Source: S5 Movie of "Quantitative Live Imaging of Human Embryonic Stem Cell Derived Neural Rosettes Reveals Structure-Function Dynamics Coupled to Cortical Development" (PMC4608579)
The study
Neural rosettes are multicellular structures in culture in which neural stem cells are arranged radially around a central lumen (apical side at the centre, basal side at the periphery). The authors film rosettes and measure the direction and speed of motion within them, as a readout of interkinetic nuclear migration (nuclei moving between apical and basal ends).

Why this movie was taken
It is part of a drug test. Early radial glial (E-RG, about day 14) rosettes from the H9 HES5::eGFP line were given 5 µM blebbistatin, an inhibitor of non-muscle myosin II ATPase, and filmed immediately afterwards. Green is cytoplasmic GFP reporting Notch-active neural stem cells, so it does not label nuclei specifically. The file plays the GFP time-lapse first, then the matched phase-contrast time-lapse, so time restarts at the switch. Images were taken every 5 min for 250 min; playback contains more frames than time points. Scale bar, per the caption, 50 µm.

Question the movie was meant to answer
With blebbistatin present, how do cells in rosettes move: in which directions relative to the rosette centre, in what inward/outward balance, and how fast?

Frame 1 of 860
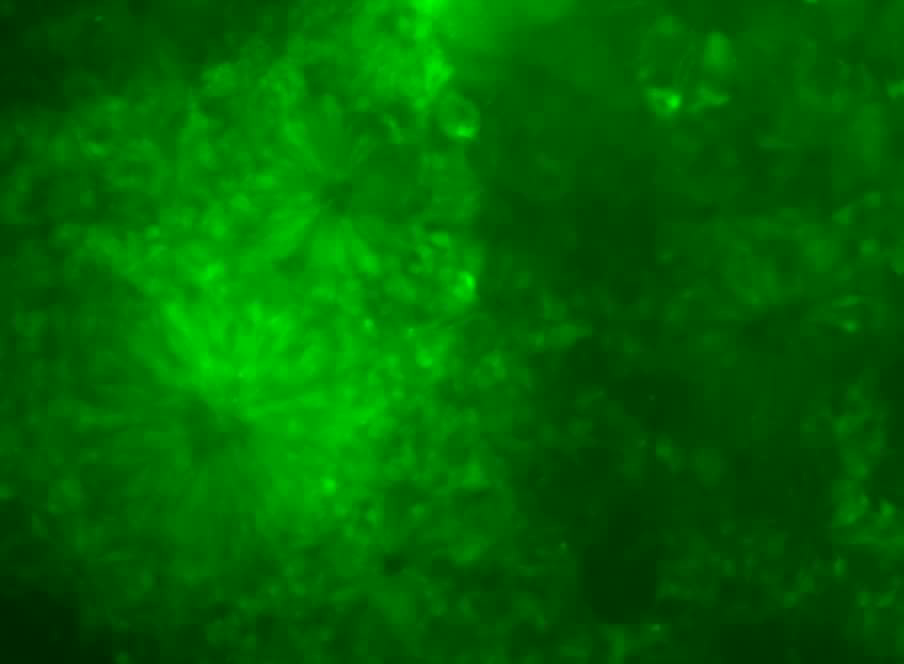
Neural stem cells here have built at least two neighbouring rosettes, each a ring of elongated, polarised cells whose apical ends converge on a small centre and whose basal ends point outward. HES5::eGFP is strongest in these radial arrays and weaker in much of the surrounding culture, so Notch activity appears concentrated where the epithelial order is clearest, though tissue thickness also affects brightness. The two dim centres where the bright streaks meet are probably the lumens or apical zones.

In neuroepithelia generally, nuclei move basally in G1, replicate DNA away from the lumen, return apically in G2 and divide there. Myosin II can help drive these movements by squeezing the cell cortex, with microtubule motors contributing to a degree that varies between tissues. It also tensions the apical actin belt that holds the cells around the lumen. Blebbistatin therefore tests both nuclear transport and rosette integrity, although blue GFP excitation can partly inactivate the drug.

At this first time point the radial architecture is still intact, so any effect of the drug has not visibly dismantled it. A few rounded bright cells sit outside the arrays, of uncertain identity. One frame cannot show direction or speed, and cytoplasmic GFP will report cell-body movement rather than nuclei directly.

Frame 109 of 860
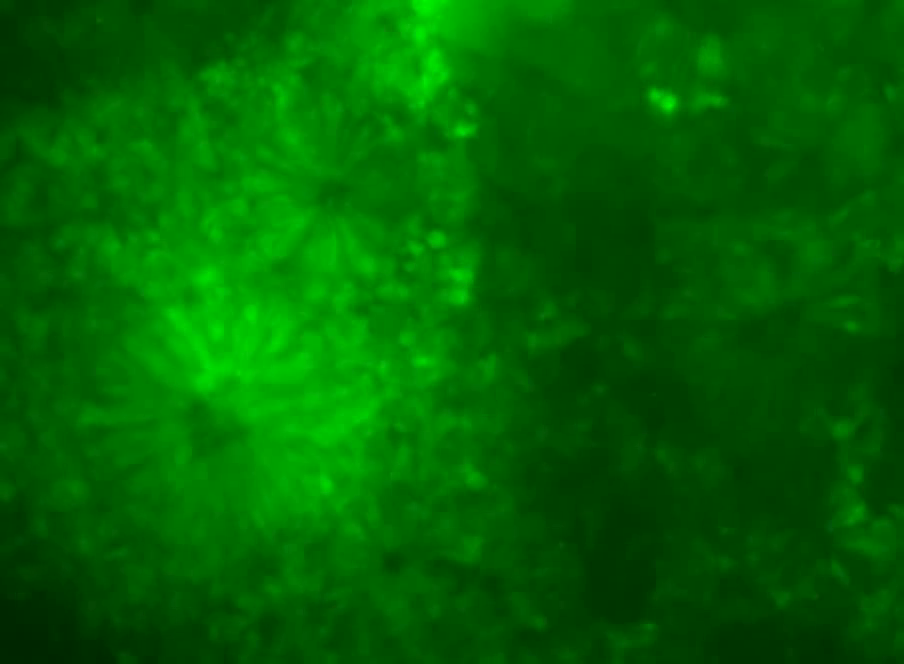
Both rosettes keep their radial organisation through about the first 45 minutes in blebbistatin (nine 5-minute steps, estimated from playback), so apical attachment has not failed on a scale visible here. Around the larger rosette, elongated cell bodies still converge on the lumen, and the spokes and dim centre become easier to distinguish. Relaxation of the apical actomyosin belt could open a lumen, but the smaller rosette's centre stays compact and a slight focus shift would also sharpen these features, so I would not call this widening.

Within the larger array, GFP-bright segments rearrange gradually while the spokes persist. About as many drift toward the lumen as away from it, and most move by less than a tenth of the lumen's radius, so cell-body movement continues without a collective surge either way. Cytoplasmic GFP leaves the nuclei unresolved, and without a control this cannot show slowing.

Change is clearer at the cluster's edge: a hollow, ring-like profile gives way to compact bright bodies, and a nearby bright cell resolves into two spots. Rounding, blebbing or death could explain these; division is possible for the pair but not established.

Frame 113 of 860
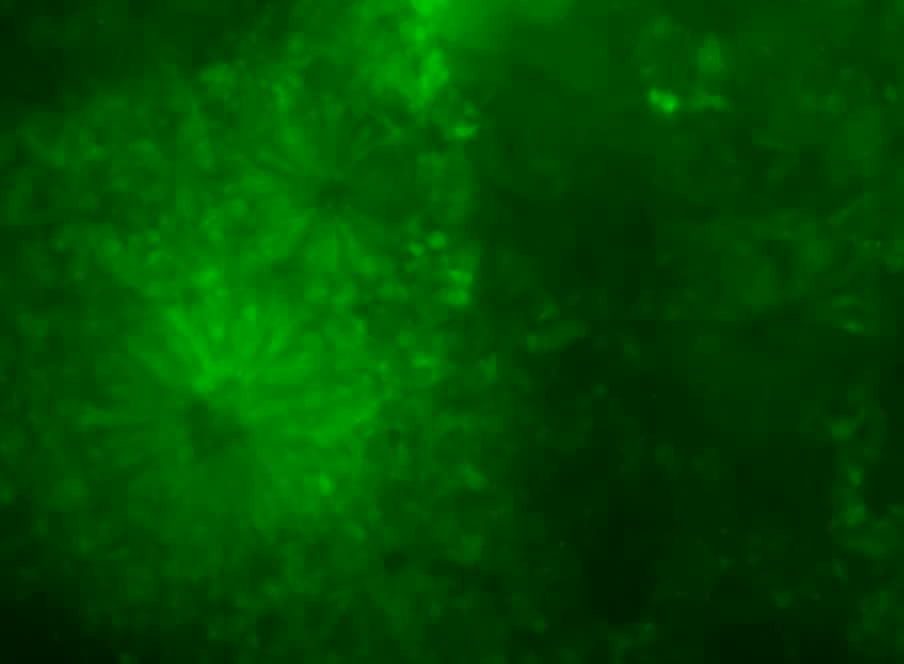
The rosette cells hold their positions and radial shape over this short interval, at most about one 5-minute step (estimated from playback). The same spokes meet the same two apical centres, and the rounded bodies at the cluster's edge have not moved appreciably. That does not show that blebbistatin has stopped nuclear migration: in other neuroepithelia nuclei typically travel only a micrometre or so in this time, too little to judge against such blurred cytoplasmic GFP.

HES5::eGFP dims abruptly across rosettes, scattered cells and background together. Loss of Notch signalling is an unlikely explanation, because existing GFP normally persists for many hours and unrelated cells would not lose it in one step. A change in illumination or exposure is more likely, so the darker lumens should not be read as apical opening.

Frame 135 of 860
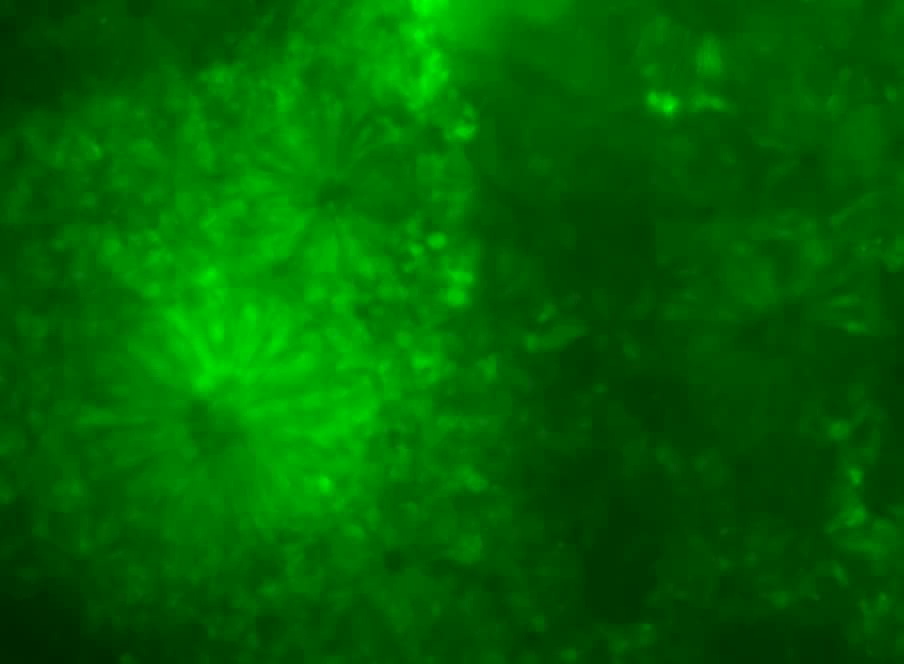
The rosette cells keep their radial packing over what is probably two or three 5-minute time points (estimated from playback), so blebbistatin has still not visibly collapsed the apical organisation. The same elongated cell bodies meet the larger rosette's lumen, bright material stays at its apical edge, and the smaller centre remains compact. Adherens junctions and microtubules may be enough to hold this shape for now, even with myosin II weakened, though the drug's effective activity here is unknown.

HES5::eGFP brightens in steps across rosettes, outlying cells and background together. This rapid recovery strengthens the earlier reading that the dimming came from illumination or exposure, not from a change in Notch activity.

Within the spokes, GFP-rich segments shift too little to give a net inward or outward direction. Outlying cells far from the rosettes change slightly more in shape and position, so motility has probably not stopped everywhere, but their movement does not report interkinetic migration.

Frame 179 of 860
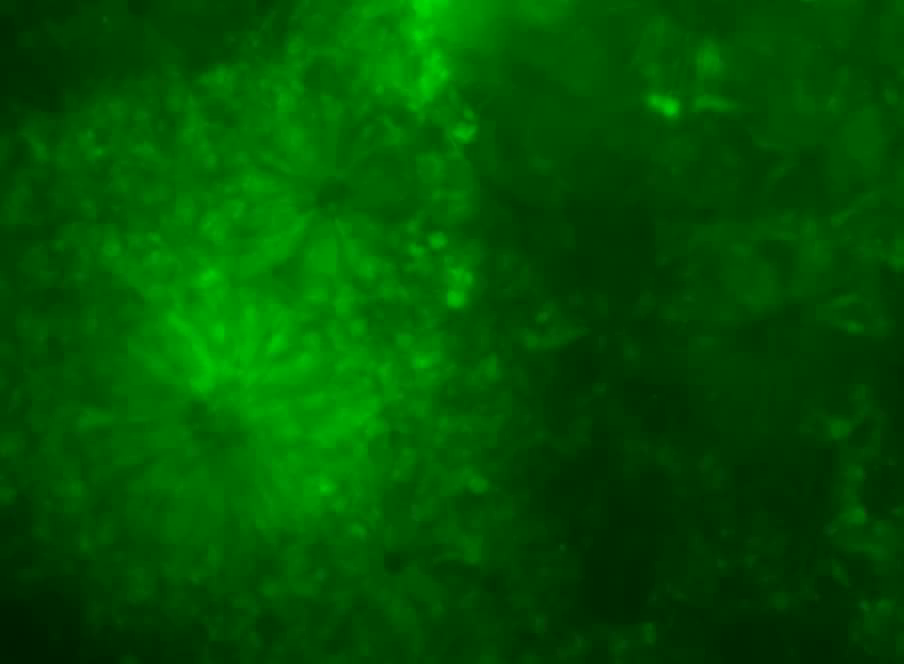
Rosette cells keep their apical attachments and radial shape through roughly another 20 minutes in blebbistatin (four 5-minute steps, estimated from playback). Spokes still converge on both centres, and neither centre clearly opens. The smaller centre looks slightly more distinct at the end, too little to call apical relaxation.

Within the larger rosette, most GFP-rich segments stay at nearly the same distance from the lumen, and the few that shift do so equally inward and outward. In other neuroepithelia, a nucleus returning apically in G2 could cover several micrometres in this time, so the absence of an obvious inward run fits slowed migration. Blurred, overlapping cytoplasmic GFP could hide such runs, however, and slower basal drift would be harder still to see.

Outlying cells change shape slightly: a bright, two-lobed body beyond the cluster becomes more continuous but keeps both lobes, so nothing separates as daughters would. GFP dims, recovers and dims across the whole culture, again arguing against a Notch response.

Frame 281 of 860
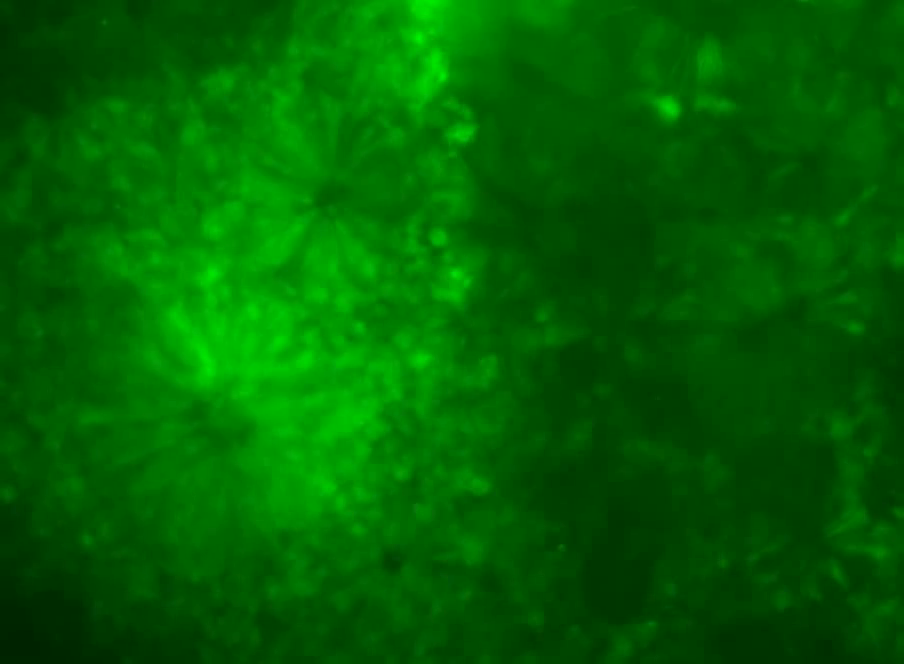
Rosette cells keep their apical ends gathered on the same two centres through roughly another 45 minutes in blebbistatin (nine 5-minute steps, estimated from playback), so neither lumen has clearly opened or collapsed. Beside the larger lumen, a GFP-rich column stays anchored and becomes a more continuous curved spoke. At mid-radius, a few compact bodies blend into streaks. Cell bodies are therefore still rearranging slowly along or between spokes. More of the traceable segments shift outward than inward, but on average by only a few percent of the lumen's radius, which slight tissue drift could also produce. I see no fast apical run, which keeps slowed migration possible but unproven.

At the cluster's edge, two compact bright bodies break into a granular, irregular patch, favouring blebbing or death over division for these cells.

Far from the rosettes, outlying cells show more thin, spindle-like profiles. In other cell types, myosin II inhibition weakens contraction and tail retraction while protrusion continues, leaving long processes; that probably contributes here, although slightly sharper focus would also reveal them.

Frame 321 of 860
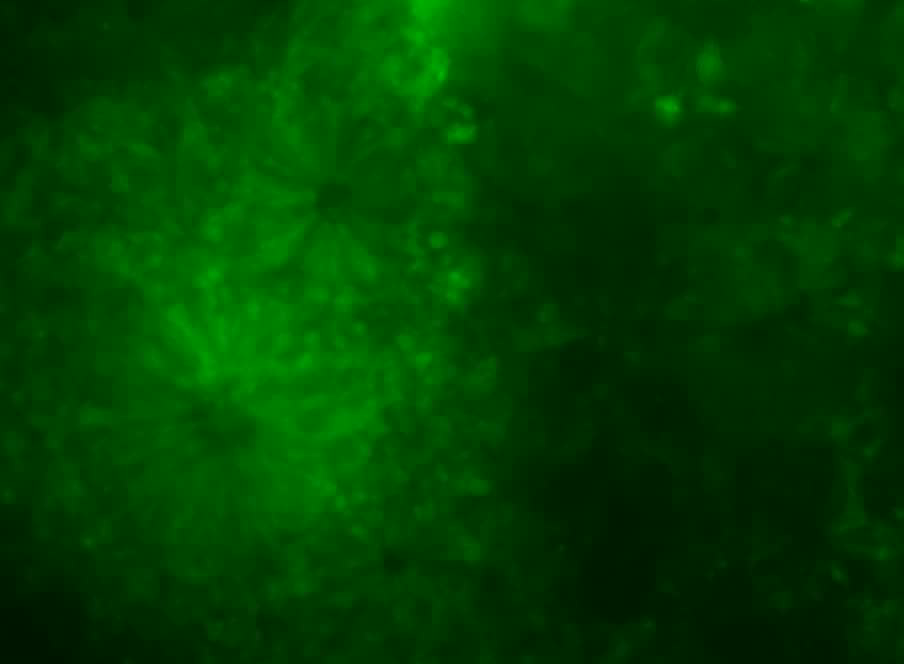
Rosette cells hold their radial architecture for roughly another 20 minutes (four 5-minute steps, estimated from playback), so partial loss of myosin II activity, if achieved, still has not detached their apical ends from either centre. The smaller rosette's lumen looks better defined, but its size changes no more than it fluctuates between neighbouring time points, so relaxed apical actomyosin gains no support here.

Within the larger rosette, the curved GFP-rich column and neighbouring spokes stay at nearly the same distance from the lumen. I see no sustained inward or outward run, which again fits slow migration without measuring it.

The granular patch at the cluster's edge persists without separating into daughters. Far from the rosettes, thin processes look shorter or vanish, which weakens my earlier link to failed tail retraction, though culture-wide dimming may hide their tips. HES5::eGFP dims, recovers and dims again everywhere, background included, so Notch activity need not have changed.

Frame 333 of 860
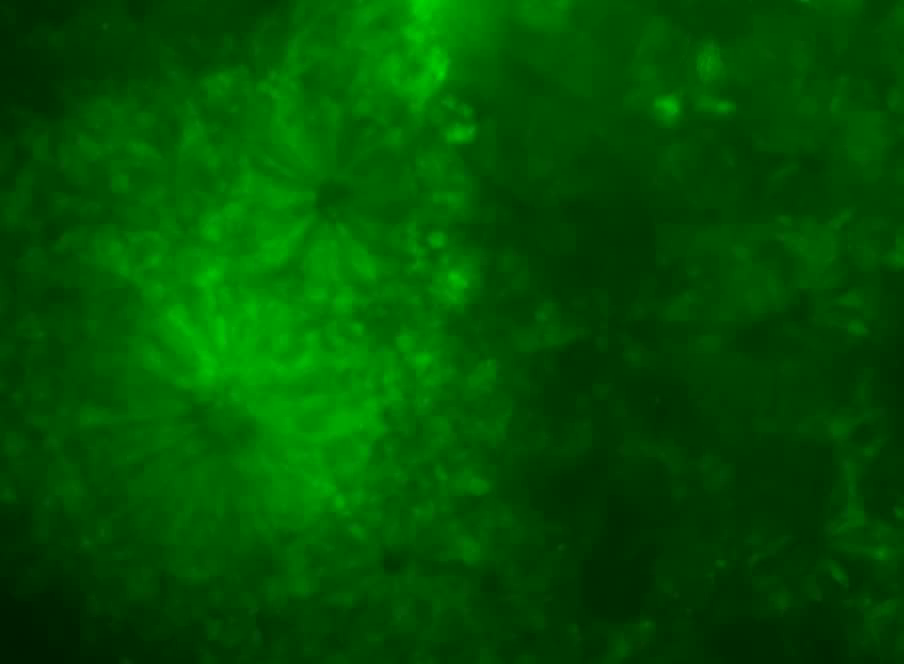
Rosette cells keep their apical ends gathered on both centres over what is probably one or two 5-minute steps (estimated from playback), with no visible inward or outward movement. The curved column beside the larger lumen and the GFP-rich bodies at mid-radius stay in place. A nucleus moving at the speeds reported in other neuroepithelia would also shift little in this time, so this stillness neither shows nor excludes slowing by blebbistatin. The smaller lumen keeps its width, so any apical relaxation has not visibly advanced.

HES5::eGFP holds steady, then brightens in a single step across rosettes, outlying cells and background, too fast and too general for new reporter synthesis, so illumination or exposure again explains it better than Notch activity. With that brightening, thin outlines and processes of outlying cells become visible again, so their apparent shortening in my last note was probably mostly dimming, not retraction.

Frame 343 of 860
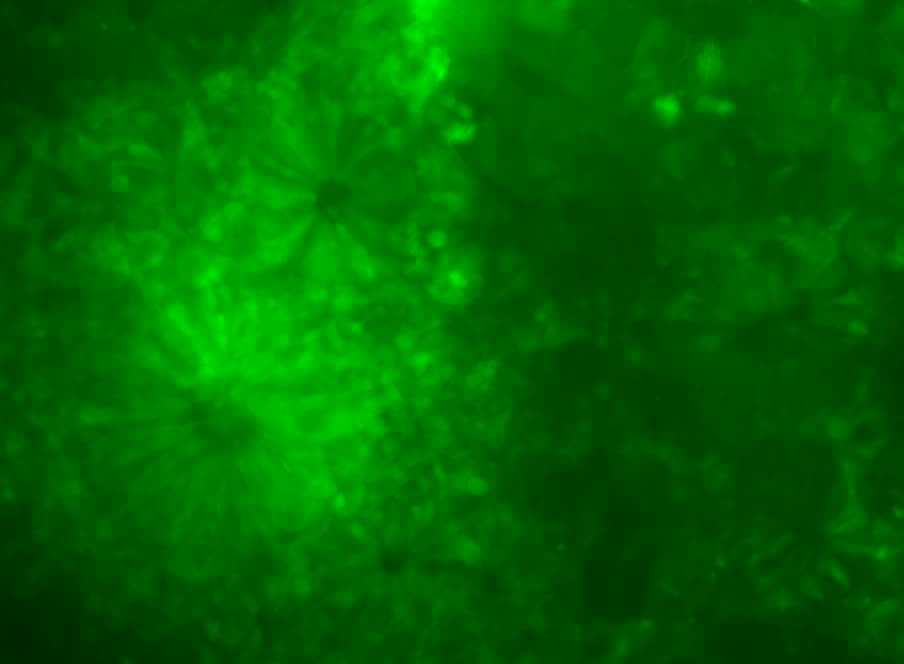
Rosette cells keep their apical ends anchored around both lumens over what is probably one 5-minute step (estimated from playback). The curved column beside the larger lumen and the GFP-rich bodies at mid-radius stay at the same distance from the centre, so no inward or outward movement is visible. This interval is too short to tell slowed nuclear migration from normal migration. The smaller lumen has a crisper rim but is no wider, so apical relaxation gains no support.

At the cluster's edge, one bright cell changes from a compact body to a bright core within a rounder, fainter outline. Swelling or blebbing could produce this, but so could a small focus change, and nothing here shows division.

HES5::eGFP holds level, then brightens in one step across rosettes, outlying cells and background. As before, that fits illumination or exposure better than a surge in Notch activity, because new reporter could not accumulate everywhere so quickly.

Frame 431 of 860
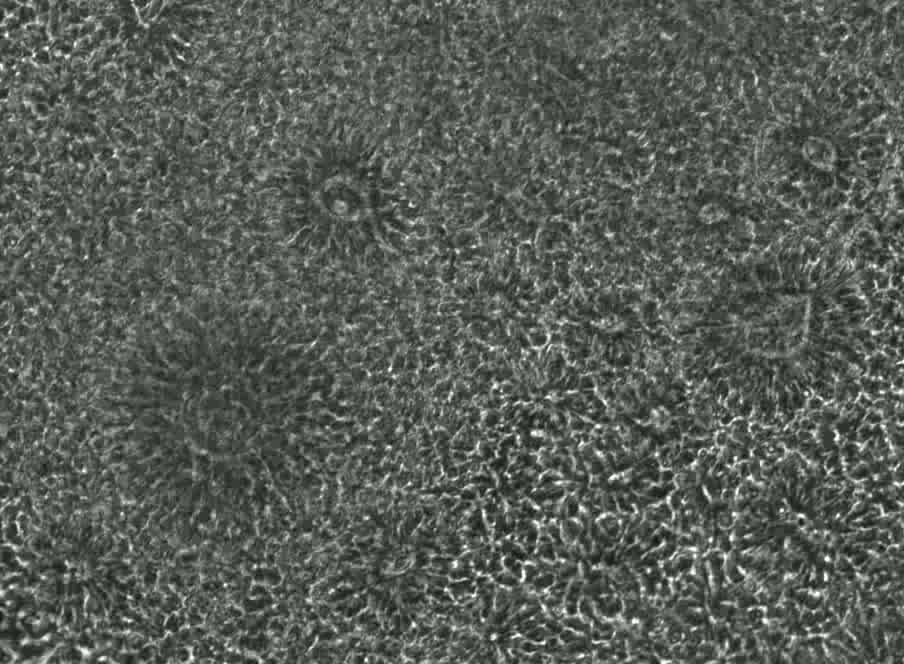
Rosette cells keep their apical ends gathered on both lumens through the last 35 minutes of the GFP record (seven 5-minute steps, estimated from playback), so blebbistatin has not visibly dismantled either array. The smaller lumen's dark centre does widen over these last steps, by about 15% in area at its margin and more at its darkest core, without an overall change in GFP sharpness. Relaxed apical actomyosin could do this; a local change of depth remains possible. GFP-rich segments change shape slightly at mid-radius and lean outward by only a few percent of the larger lumen's radius, with no fast inward run. One elongated cell beyond the cluster shrinks to a small spot, fitting rounding, death or movement out of focus.

The record then restarts in phase contrast, so these cells are back near the start of treatment. A faint, partial rim, probably the apical junctional boundary, surrounds the larger lumen, and the smaller lumen is already open around a rounded body, perhaps a shed or mitotic cell. Any late change there therefore enlarges an existing lumen.

Further rosettes, including one with an angular lumen, now appear where HES5::eGFP was dim. I should correct my first note: epithelial order does not track strong reporter signal, and some "outlying" spindle cells belong to or border these rosettes.

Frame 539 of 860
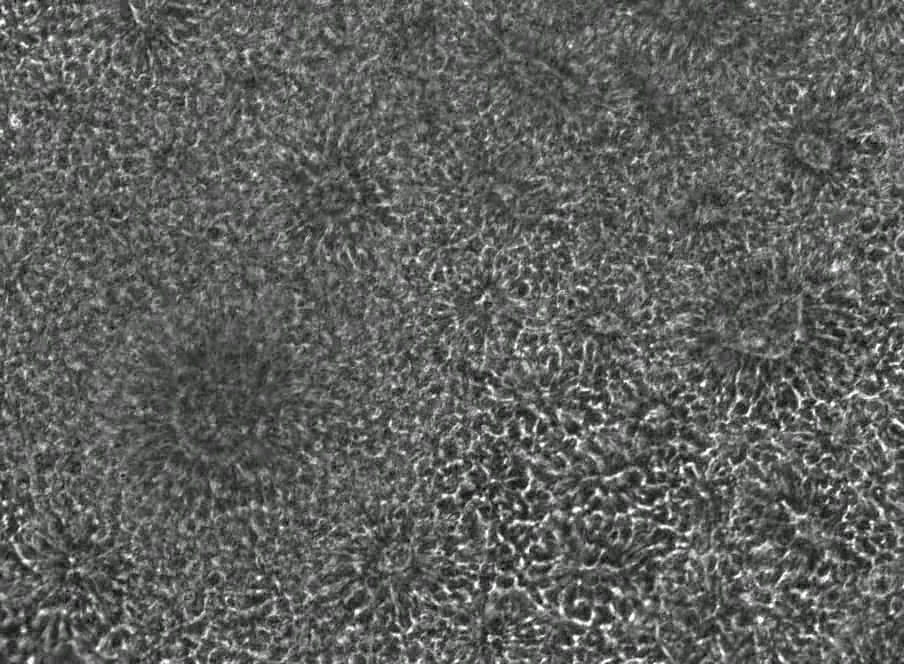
Rosette cells keep their apical ends anchored through about the first 45 minutes of the phase-contrast record (nine 5-minute steps, estimated from playback), while the contents of their lumens change. In the smaller GFP-bright rosette, the rounded body fades within about 15 minutes; it may have been shed, divided or moved out of focus. Parts of the surrounding rim outlast it, so I would not infer that the lumen narrowed. The larger lumen's rim stays faint and partial.

The angular lumen keeps its straight side, and its lower boundary, curved from the start, stays in place, so nothing here shows apical relaxation rounding it. In the last 10–15 minutes two refractile bodies become distinct against that boundary, one near the straight side's lower end and one settling toward the lower edge. Neuroepithelial cells round up apically to divide, and in zebrafish retina blebbistatin blocks their cytokinesis and leaves stalled nuclei at the apical surface (PMC2791877). These could be such cells, or shed material in the lumen.

Between rosettes, the refractile network of cell borders keeps reshaping, so cells have not frozen. Around the lumens, spokes shift slightly without a traceable inward or outward run; phase contrast shows whole-cell texture, so nuclear direction and speed remain unresolved.

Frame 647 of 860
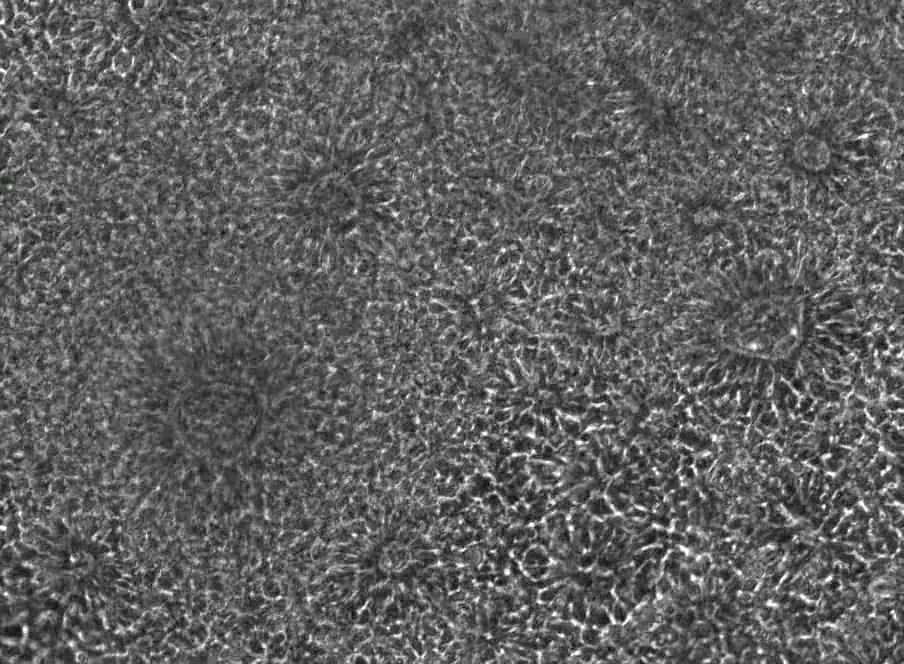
Rosette cells stay anchored around their lumens through roughly the next 50 minutes of the phase-contrast record (ten 5-minute steps, estimated from playback), while their bodies keep rearranging. The larger GFP-bright rosette's apical rim becomes traceable again at a nearly constant radius, so its earlier faintness was probably focus or tissue depth, not junction loss. The angular lumen keeps its straight side and corner. The two refractile bodies stay against its apical boundary throughout. Mitotic rounding normally ends sooner than this, so they are more likely shed material or cells stalled in division by myosin II inhibition; I see no division.

Around that lumen, cells on the basal side turn from a honeycomb-like network into a clearer fringe of radial spokes, fitting elongation or realignment, though focus may contribute. Between rosettes, cell borders are extensively remodelled, so any myosin II inhibition has not stopped motility; protrusion and residual contractility could drive it. I cannot follow a sustained inward or outward run, so migration balance and speed remain unresolved.

